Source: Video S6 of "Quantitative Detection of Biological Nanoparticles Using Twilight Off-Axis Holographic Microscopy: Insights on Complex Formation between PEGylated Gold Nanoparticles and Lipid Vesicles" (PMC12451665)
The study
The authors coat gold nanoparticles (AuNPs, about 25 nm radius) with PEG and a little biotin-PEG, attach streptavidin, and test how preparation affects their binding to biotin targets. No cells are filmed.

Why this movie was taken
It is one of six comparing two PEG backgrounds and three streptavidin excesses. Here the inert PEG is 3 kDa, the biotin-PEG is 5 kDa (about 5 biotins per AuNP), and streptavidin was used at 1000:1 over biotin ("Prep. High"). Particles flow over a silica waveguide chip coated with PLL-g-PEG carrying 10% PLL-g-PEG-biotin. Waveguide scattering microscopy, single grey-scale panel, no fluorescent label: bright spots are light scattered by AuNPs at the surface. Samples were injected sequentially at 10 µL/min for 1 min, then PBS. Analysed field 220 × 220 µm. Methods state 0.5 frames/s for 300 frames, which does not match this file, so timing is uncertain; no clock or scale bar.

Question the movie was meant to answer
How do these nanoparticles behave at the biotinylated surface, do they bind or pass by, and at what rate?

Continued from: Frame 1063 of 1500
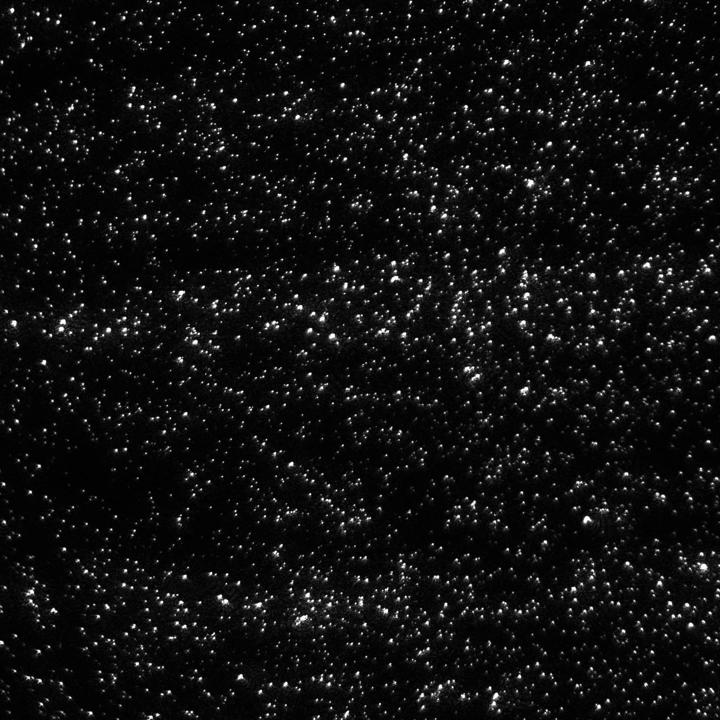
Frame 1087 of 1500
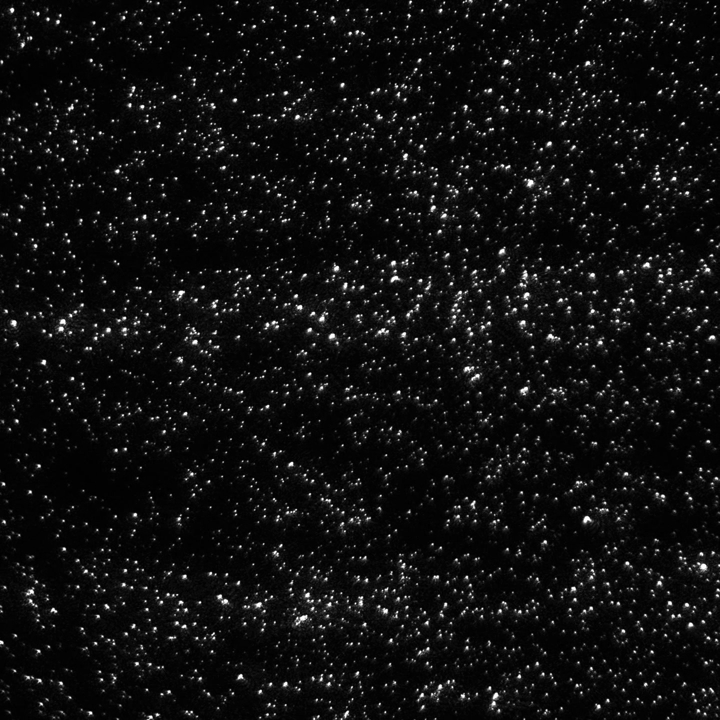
The particles stay bound and one more arrives: a bright scatterer appears in a single step in a nearly empty area near frame 1078 and holds its place. No particle leaves. The bright close pair, the curved row and the faint singles around them all keep their arrangement, and the brief sideways shift shared by the whole population comes from the chip or image. The newcomer outshines its immediate neighbours, so it may be a small cluster, or it may sit in stronger guided light.

The particles' own chemistry bears on the capture rate. If biotin-PEG is spread randomly at about five per AuNP, fewer than 1% of particles would carry none and about 3% would carry only one. Particles lacking biotin are therefore an unlikely reason for the present scarcity of captures, unless many tethers fold into the 3 kDa brush or fail to load streptavidin. The earlier rush of arrivals shows that many particles were competent to bind, which leaves a dwindling supply or partly blocked film biotins as the likelier limits now.

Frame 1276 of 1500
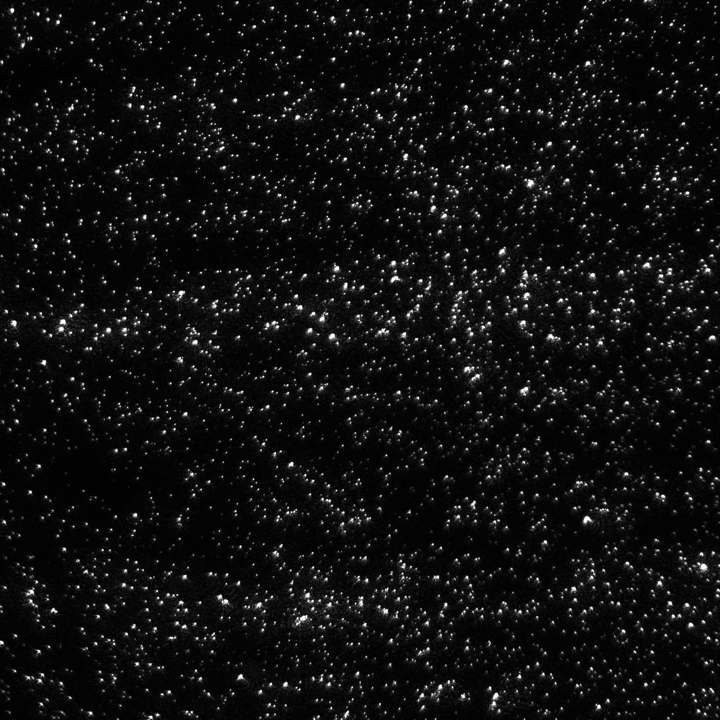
Net capture has stopped: over this long interval about two particles clearly arrive and four leave, so release now matches or slightly exceeds capture. The departures are single steps to darkness, near frames 1129, 1195, 1210 and 1213. Two of those scatterers had been captured in this movie and two were there from the start. The bright close pair, the curved row beside it and the faint singles in the sparser zone above all persist, and other brightness changes stay within the shared flicker.

The slowdown is real and large. Arrivals reached around 14 per camera image near frame 325 and are now about one in nearly twenty images. That is too big a fall for chance, and the film can't be physically full. A particle supply ending as PBS follows the 1-min plug is the simplest cause, because the last arrivals gathered on one flank, as a delayed tail of the plug would. Free streptavidin filling the remaining film biotins isn't excluded. A fresh particle injection would separate the two: renewed capture would show that biotins are still open.

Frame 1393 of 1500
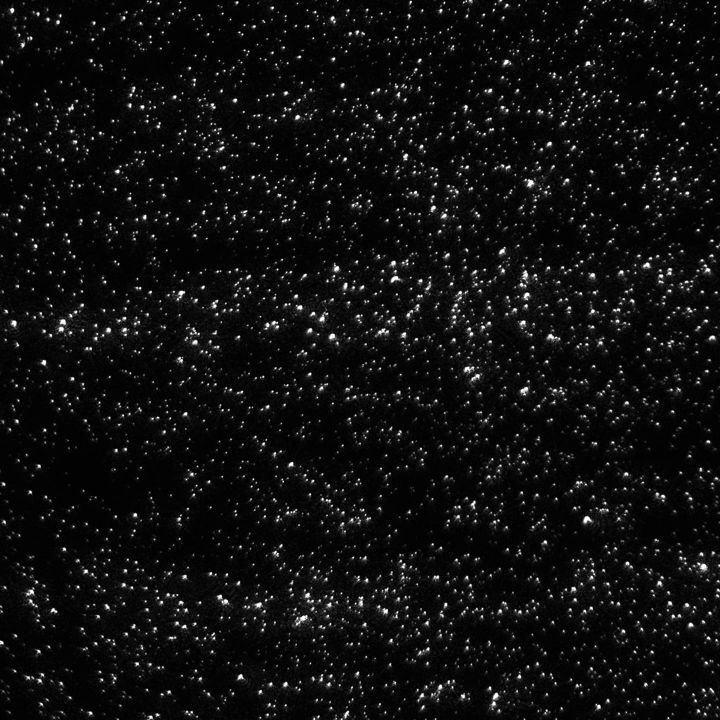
The particles stay captured, with no clear new arrival and two departures: one scatterer caught earlier in the movie vanishes near frame 1318, and another goes dark at the last image of the interval. The bright close pair, the curved row beside it and the faint singles above keep their arrangement. The flickering particle near the field edge still jumps between bright and dim while holding its place, so its changes should not be counted as binding and release.

The continued retention argues against weak, quickly reversible sticking for nearly all particles, but it doesn't require several bonds per AuNP. In other work, streptavidin-biotin in solution opens at about 0.0000024 per second, a half-life of days [PMC6394990]. If the stated 0.5 images per second is right, this recording lasts ten minutes, and only a handful of the 3,500 scatterers would be expected to leave even on one bond each. The observed few are of that order, though somewhat more. Strong nonspecific adhesion or fixed chip scatterers would look equally stable, so only a biotin-free film could show how much of this retention is specific.

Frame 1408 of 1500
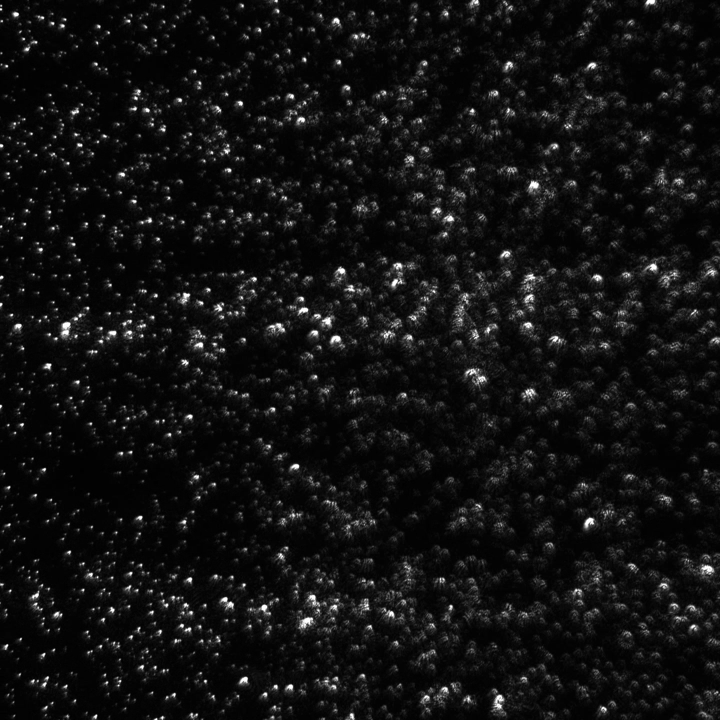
The particles almost certainly remain bound to the film, although I can't judge capture or release at the end of this interval. They begin sharp, then swell progressively into streaked fans, much more strongly toward one side of the field, while the whole pattern shifts slightly together. The bright close pair, the curved row and the main groups remain recognisable, so this is a graded loss of focus, probably from the chip tilting or bending. Particles lifting off would leave the shallow evanescent field and go dark within a fraction of a micrometre, and would not swell in place.

A pressure change or valve switch could cause such a disturbance, as I guessed for the two earlier episodes, but the movie shows no flow change. If fresh particles are on their way, new lasting spots should appear once focus returns. If none appear, that alone would not show the film biotins are blocked, since the liquid might be only PBS.

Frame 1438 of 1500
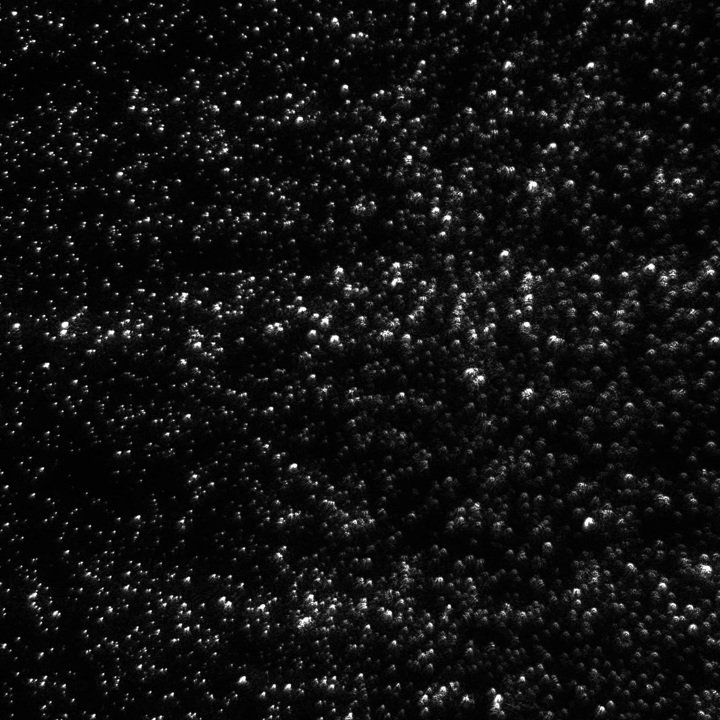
The particles stay bound through the disturbance, and as focus partly returns the same population reappears in place. The smears shrink gradually, first toward the already sharper side, where singles and tight groups are again distinct. The bright close pair, the curved row and their neighbours keep their arrangement apart from a tiny shared shift. The far side is still smeared, so this recovery is slower and less complete than in the earlier blurs, more like a chip or stage settling than a brief jolt.

In the readable part I can find no lasting new spot or gap. That gives no sign so far of fresh particles being captured, or of weakly held ones being stripped off, as might happen if a flow surge had caused the tilt. Faint particles on the blurred side can't be counted, since defocus spreads their light, so their dimness shouldn't be read as release. The quiet stretch probably continues, but its cause remains open.

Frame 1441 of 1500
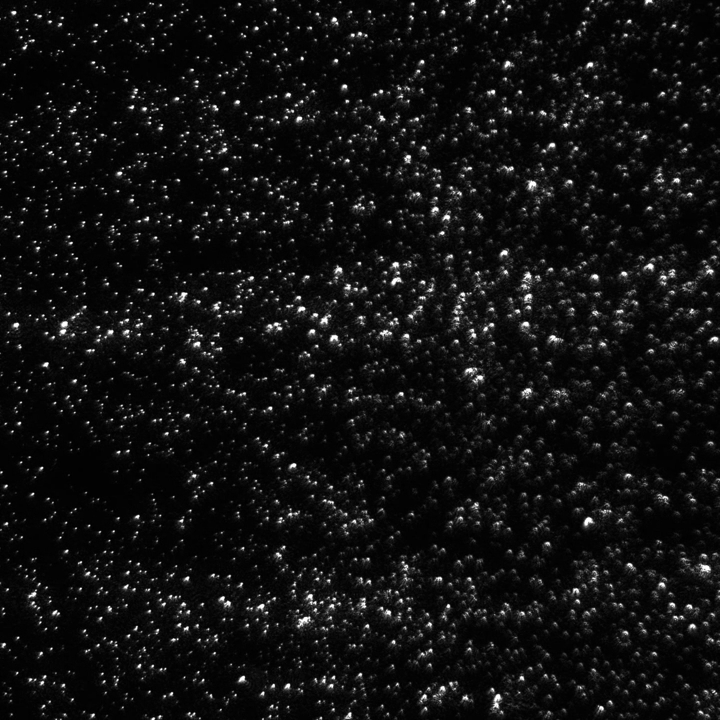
The particles stay captured, and I can identify no arrival or release over these three frames. Focus keeps creeping back from the sharper side, so in the middle of the field smears tighten into singles and close groups. The bright close pair, the curved row and the chain of particles near it are all still in place, apart from a very small shift shared by all of them. The far side remains smeared and can't be counted.

Spots that become easier to see here are concentrating the same light, so they shouldn't be read as new binding. Their return in the same arrangement supports the earlier view that dimness during the blur was not release. Whatever disturbed the chip apparently did not strip particles from the readable film, as expected for streptavidin-biotin anchoring, though strong nonspecific adhesion would do the same. The interval is too short to test whether capture has resumed.

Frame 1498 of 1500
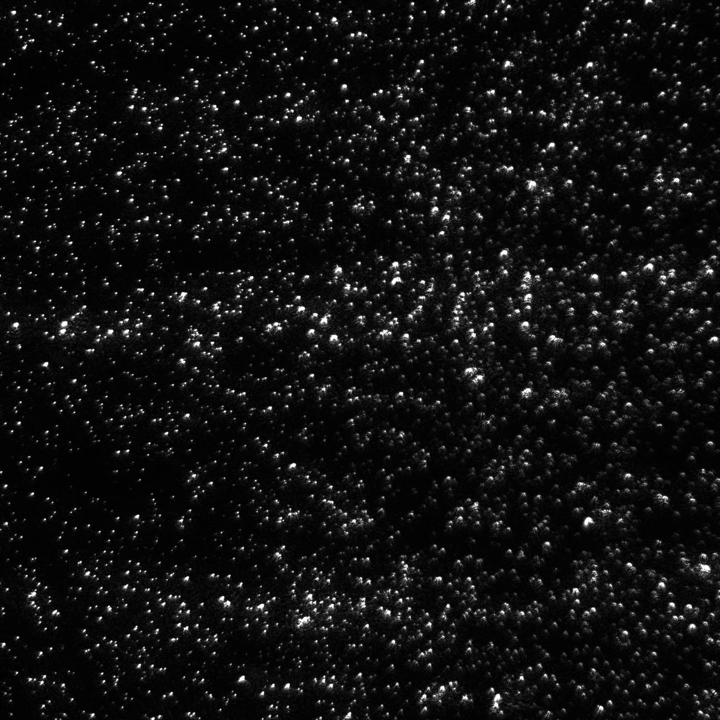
The particles stay bound to the end of the recording, with no lasting arrival or release in this last stretch. The bright close pair, the curved row and the chain beside it keep their arrangement, and particles captured earlier in the movie are still in place. Focus has almost stopped improving and the far side remains smeared, so the chip seems to have settled slightly tilted; faint captures there could be missed.

Overall, the movie shows strong retention and one burst of capture. Nearly 600 particles arrived, almost all between frames 160 and 530 and most rapidly around frame 325, adding about a fifth to the roughly three thousand scatterers inherited from earlier injections. Some twenty scatterers left, nine of them particles captured here. The inherited population's stability can't be credited to the 1000:1 preparation, but that of the new arrivals can be judged directly: fewer than 2% were seen to leave.

Streptavidin-biotin anchoring fits the lasting arrest, but specificity needs a biotin-free film. A binding constant also needs the particle concentration and recorded injection times.

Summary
Gold nanoparticles carry streptavidin on biotin-ended tethers above a 3 kDa PEG brush and can dock on biotin in the PLL-g-PEG film. About three thousand scatterers are already at the surface in frame 1, nearly all of them also present on the same film at the end of companion Video S5, so they come from earlier injections or the chip. The present sample binds in one burst. Nothing arrives until frame 160, just after a small jolt. About 500 particles then stop by frame 457, at up to about 14 per camera image near frame 325, and about 60 more by frame 646. Thereafter a trickle of some 25 arrivals is set against about 14 departures, and the count levels off.

Arrivals are single-step and stay. In all, nearly 600 particles arrive and about twenty scatterers leave. None visibly rolls or hops. Defocus around frames 58–66, 973–991 and 1393 to the end is optical; the last episode leaves one side hard to count. Each image is shown five times, so the file holds 300 images, as the methods state. At 0.5 images per second it would last ten minutes, with most capture inside about two and a half minutes.

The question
The particles bind, and most of those seen to touch the film stay. If the stated frame rate holds, the peak rate is about seven per second over the field, close to 150 per mm² per second; the average across the burst is about half that. Passing particles can be seen by this method: in Video S1 (low streptavidin, 5 kDa background) up to about 40 brief spots or streaks per image cross the film, and in Video S2 (medium) about 30. Here brief visits are about one per image at the height of capture, so passing without binding is uncommon, although crowding and display scaling hide some. Video S5, the medium preparation on this PEG background, gains roughly as many particles (about 400 against 470 by a common, cruder count), so this pair alone gives no clear benefit of the highest excess. A rate constant needs particle concentration, and specificity needs a biotin-free film.

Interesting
Capture probably ends because the particle plug runs out. Between frames 250 and 350 one flank catches about twice as many particles as the other, and after frame 457 the opposite flank takes most of the late arrivals. Streaks of passing particles in Video S1 run at right angles to this, so slower flow toward one side of the channel would explain the delay. Confidence is moderate, because free streptavidin could block biotins unevenly too. A second injection of washed particles would test it.

Recently captured particles leave more often than older ones: nine of nearly 600, against about ten of some three thousand. They may hold by one bond while the older population has already lost its weak members. Confidence is low, given the small numbers and possible fixed scatterers. Lower film biotin density, free-biotin competition or a longer rinse would test it.

One particle near the field edge, captured near frame 409, stays put but flickers about four-fold until focus is lost. An elongated particle or a pair swivelling on a loose tether could do this. Confidence is low. Polarised illumination, or electron microscopy of the same spot, would show whether it is a pair.

